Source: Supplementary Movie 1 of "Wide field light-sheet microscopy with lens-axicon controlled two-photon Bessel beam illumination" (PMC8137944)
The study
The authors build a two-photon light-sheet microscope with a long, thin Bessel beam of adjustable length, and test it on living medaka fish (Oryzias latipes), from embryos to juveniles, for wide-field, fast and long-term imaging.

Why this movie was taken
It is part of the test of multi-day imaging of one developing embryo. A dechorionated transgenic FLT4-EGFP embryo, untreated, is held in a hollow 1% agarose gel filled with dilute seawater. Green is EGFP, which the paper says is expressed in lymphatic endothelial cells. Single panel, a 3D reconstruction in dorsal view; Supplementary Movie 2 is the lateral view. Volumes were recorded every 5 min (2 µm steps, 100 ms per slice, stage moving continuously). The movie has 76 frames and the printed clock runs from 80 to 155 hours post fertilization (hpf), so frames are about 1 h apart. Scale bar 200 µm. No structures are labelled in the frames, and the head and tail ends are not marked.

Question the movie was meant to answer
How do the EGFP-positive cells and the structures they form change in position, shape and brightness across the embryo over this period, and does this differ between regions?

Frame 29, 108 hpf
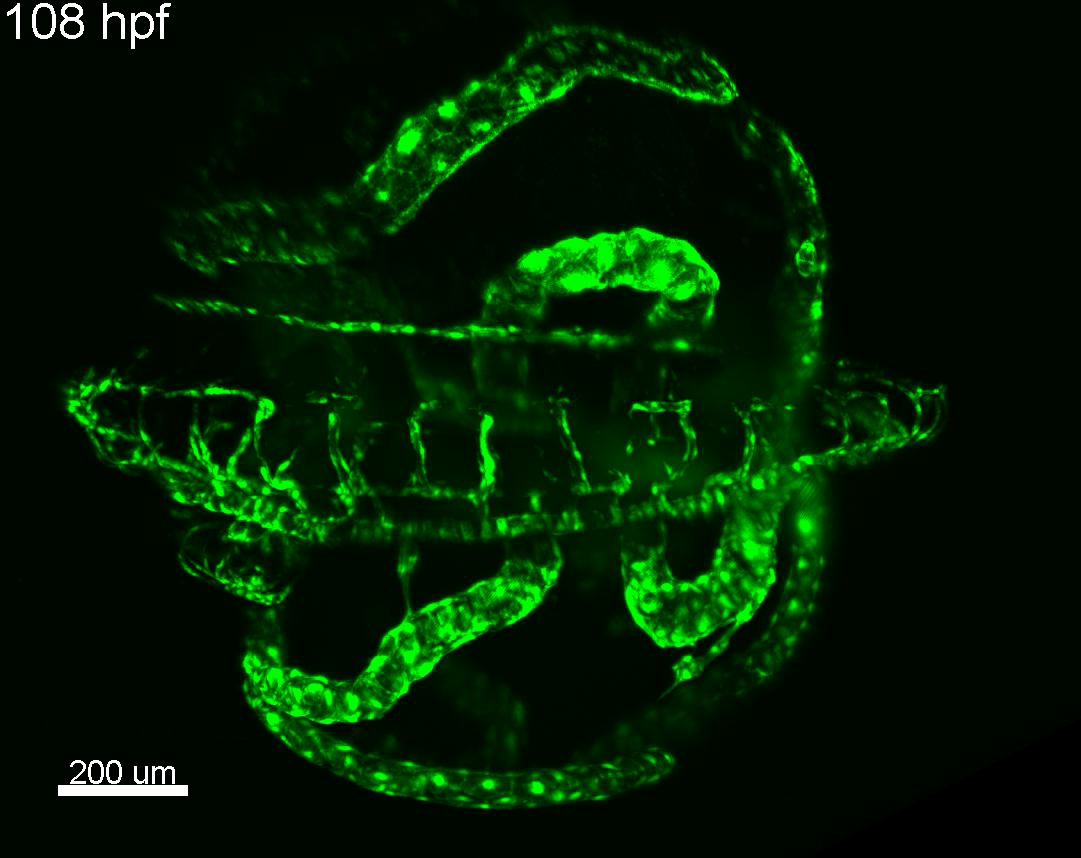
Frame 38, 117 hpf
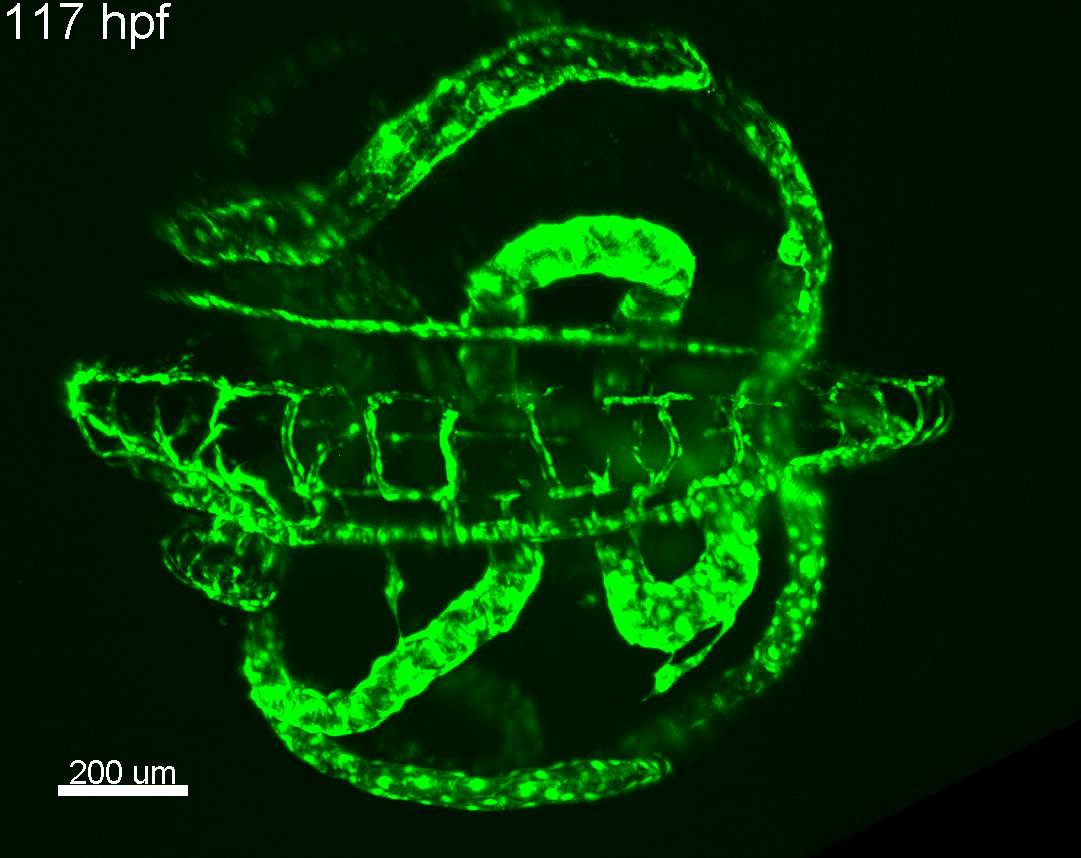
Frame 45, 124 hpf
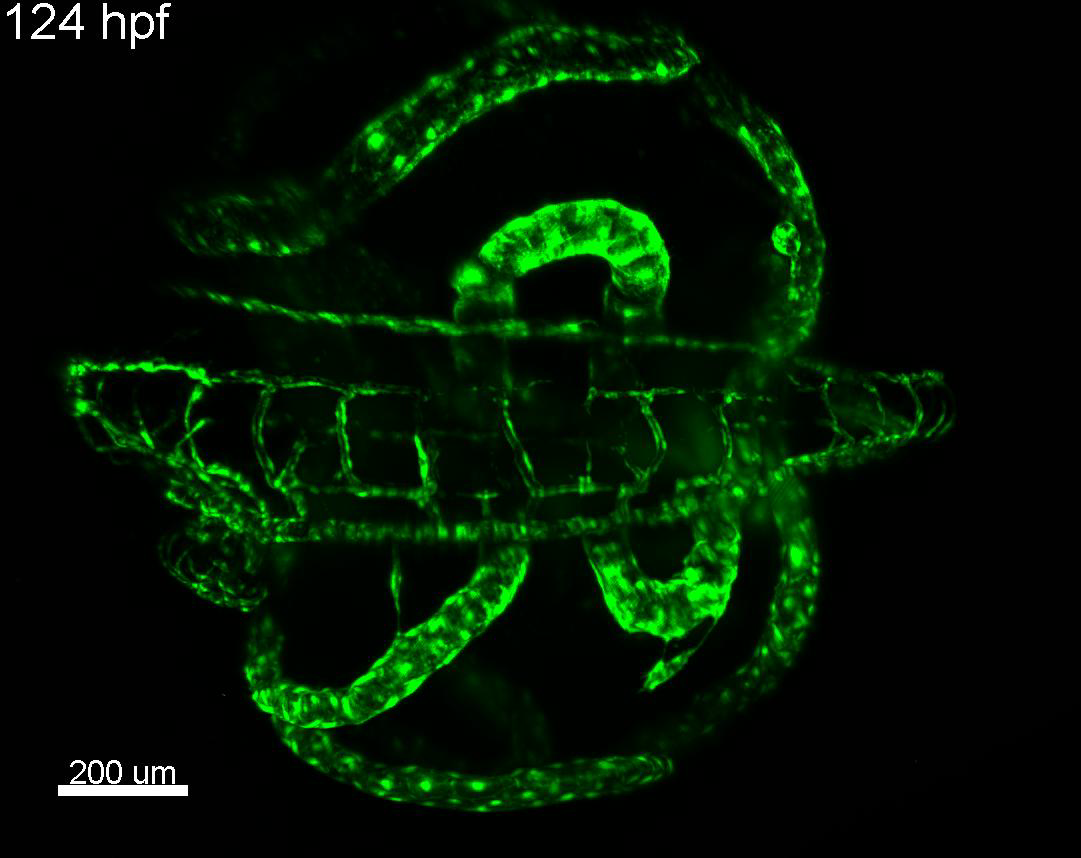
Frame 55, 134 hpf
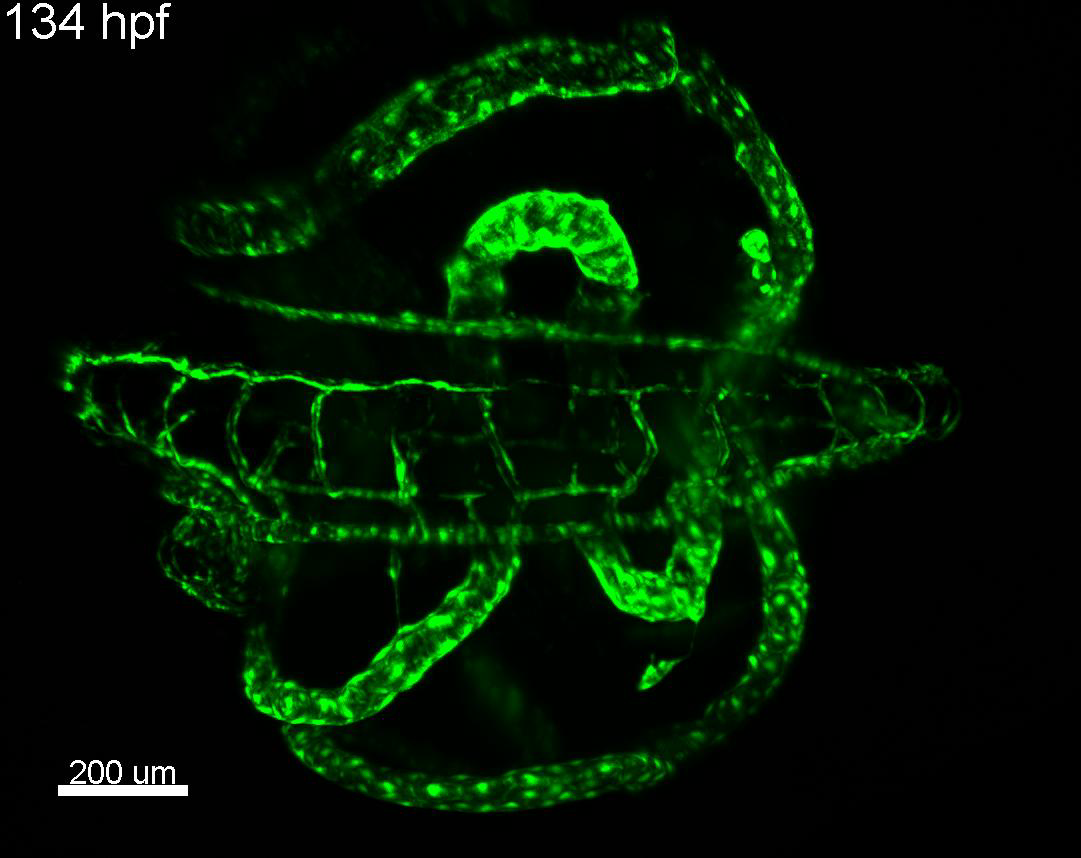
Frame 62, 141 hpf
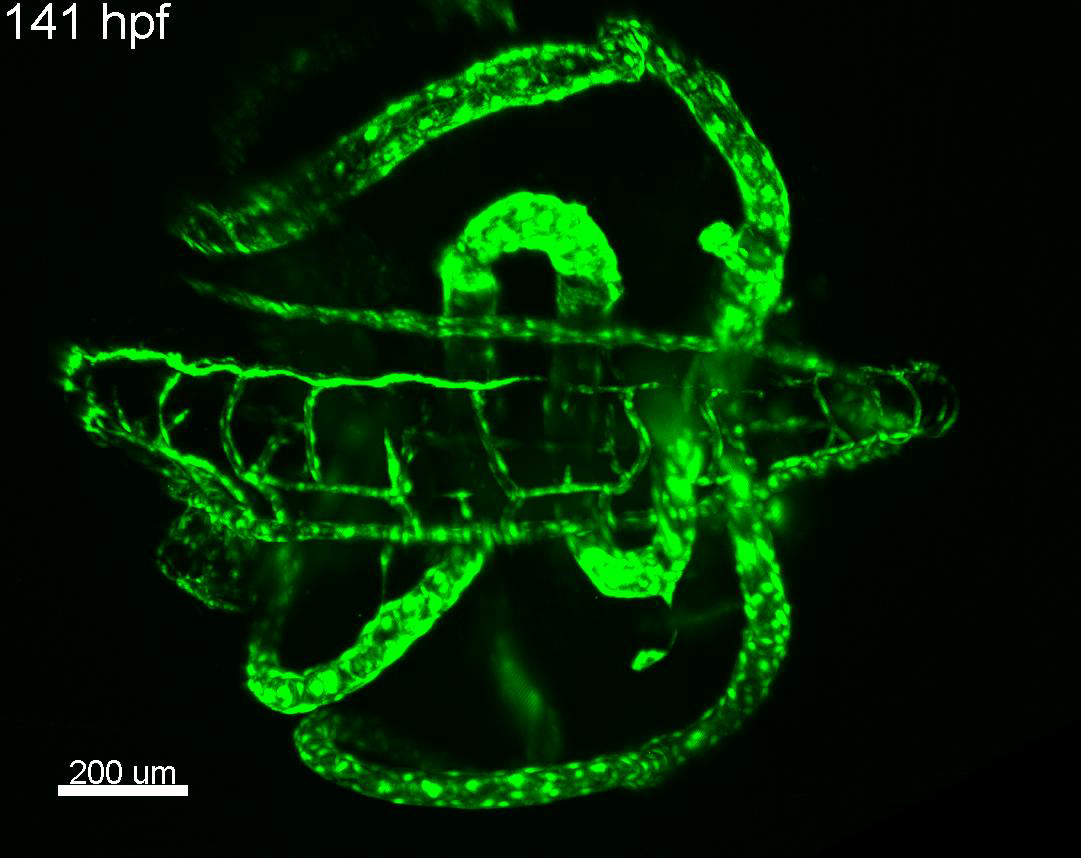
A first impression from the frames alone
A persistent necked bud on a yolk vein. A ring-like group of cells is visible in the vein wall by 108 hpf, possibly as early as about 95. It stands out from the wall by 134, has a narrow neck and darker centre at 145, and returns after the yolk roll at 155, brighter and apparently larger. Only one such bud is visible. An isolated rounded outgrowth that lasts about two days without extending is not typical of a filopodial sprout. It could be an aneurysm-like outpocketing, a blind lymphatic-type bud, a pruned branch stump or a cluster of attached blood or immune cells. Overexposure exaggerates its late size.

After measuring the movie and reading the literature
Two stalked bulbs left on yolk veins
In one medaka embryo, a hollow stalked knob of vessel-type cells on a yolk vein is there from the first frame, has a partner on the other flank that thins to a thread, and lasts three days; both may be leftovers of side branches that were withdrawn.

What remains untested comes first. There is one embryo, no recording before 80 hpf, no blood tracer and no cell-type marker, so neither the cause nor the contents of these bodies can be settled. A claim of growth also failed: the bulb widens in the dorsal view, but not in the lateral view of the same recording, where it tends to narrow. Turning and neighbouring signal explain this better than steady enlargement. Late brightness is overexposure.

The structure itself is real. A hollow, necked body is visible in 70 of 70 dorsal frames inspected and 39 of 39 lateral frames inspected. It did not bud from the vein wall at 108 hpf. It is present at 80 hpf, and by 86-98 hpf is a club about 30 by 55 µm on a stalk beside the outer vein. The vein then overlaps it in projection, giving the 'ring in the wall', and later the two look separate again. In the yolk roll it swings with the vein, joined by a tapering neck.

Nor is it alone. On the other flank a second blind body sits on a cellular stalk from the U-shaped vein, visible in 64 of 64 frames inspected. That stalk thins to a thread by about 124-129 hpf, and the body falls from about 1,100-1,290 to about 700 µm² by 143 hpf, with one value against the trend.

So 1 of 2 bodies shows a regression-like series. The other keeps its body, while its single hollow becomes divided into compartments, judged by eye. Neither grows into a vessel. I favour remnants of withdrawn yolk-vein branches at about 45%; an arrested sprout or lymphatic-type bud is the main rival at about 25%. A wall aneurysm, attached blood cells or a fold fit less well. Imaging stress cannot explain presence in frame 1 but could affect persistence.

The paper does not mention either body in the passages read, though both appear unmarked in Fig. 7b; Fig. 7a and Supplementary Fig. 7a do not settle the matter. The nearest paper opened, on zebrafish subintestinal veins, shows branches thinning to one bridging cell, with the cells rejoining the parent veins. What is left as new is narrow: in one medaka embryo, two blind bodies persist on yolk veins, one of them for 75 h. Deciding tests are a tracer, a nuclear marker, recording from before 80 hpf, and sibling embryos, starting with the authors' second one.

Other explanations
1. Arrested blind sprout or lymphatic-type bud, about 25%. For: Flt4 reporter, hollow tip, added compartments; the partner carries a fine tip process at about 93-123 hpf and a second fine contact to the U vein at about 116-134 hpf. Against: no extension in up to 75 h; the reporter also labels the yolk veins, so it does not establish lymphatic fate.
2. Stable endothelial bodies of unknown function, normal for this stage, about 8%. For: present on both flanks. Against: the partner shrinks; no second embryo.
3. Effect of dechorionation, confinement or repeated two-photon exposure, about 8%. For: one embryo, volumes every 5 min. Against: both bodies exist in frame 1; later persistence could still be affected.
4. Aneurysm-like outpocketing of the vein wall, about 5%. Against: long stalk, and seen apart from the outer vein before the overlap.
5. Cluster of blood or immune cells, about 5%. For: cell-sized compartments. Against: lasting stalk and cohesion. Unlabelled blood cells held inside an endothelial shell remain possible and are compatible with the best guess.
6. Fold or projection artefact, about 2%. Against: visible in two views and coherent through the roll.

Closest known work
Nearest: PMC4401649 (passages opened), pruning of zebrafish subintestinal veins. Same: a multicellular branch reduced to a last bridging cell and thread. Different: cells rejoin the parent veins. Left as new: a medaka yolk-vein case in which, in 1 embryo, 2 blind bodies persist, one for 75 h.
PMC3795766 (passages opened), pruning of a zebrafish eye vessel. Same: multicellular to unicellular tube, then detachment. Different: done between 36 and 45 hpf, with cell death; no lasting bulb in the passages read.
PMC10110397 (passages opened), kugeln on zebrafish cerebral vessels. Same: spherical hollow outpocketing. Different: transient, reported only on cerebral vessels, without cytoplasm; no multicellular-looking stalk.
PMC11856006 (abstract and highlights passages opened), endothelial nuclei crowd under high glucose. Different: within intersegmental vessels, under treatment.
PMC8318303, PMC4401640 (search abstracts only): regression by cell rearrangement.
No open medaka account of yolk-vein branch remnants was found; the medaka vascular atlases cited by the paper were not read, so it may be described there.

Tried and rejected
Growth of the bulb: dropped, because the lateral view does not show it. Brightening: no trend relative to the vein, and raw frame brightness varies from 9.5 to 61.7. Threshold outlines leaked into the vein or took one lobe; not used. Partner area at frame 76 (3,198 µm²) merged with a vein; discarded. Cell counts: not attempted, no nuclear marker. Exact mirror symmetry: only hand-read tip positions, so not claimed beyond one body on each flank.

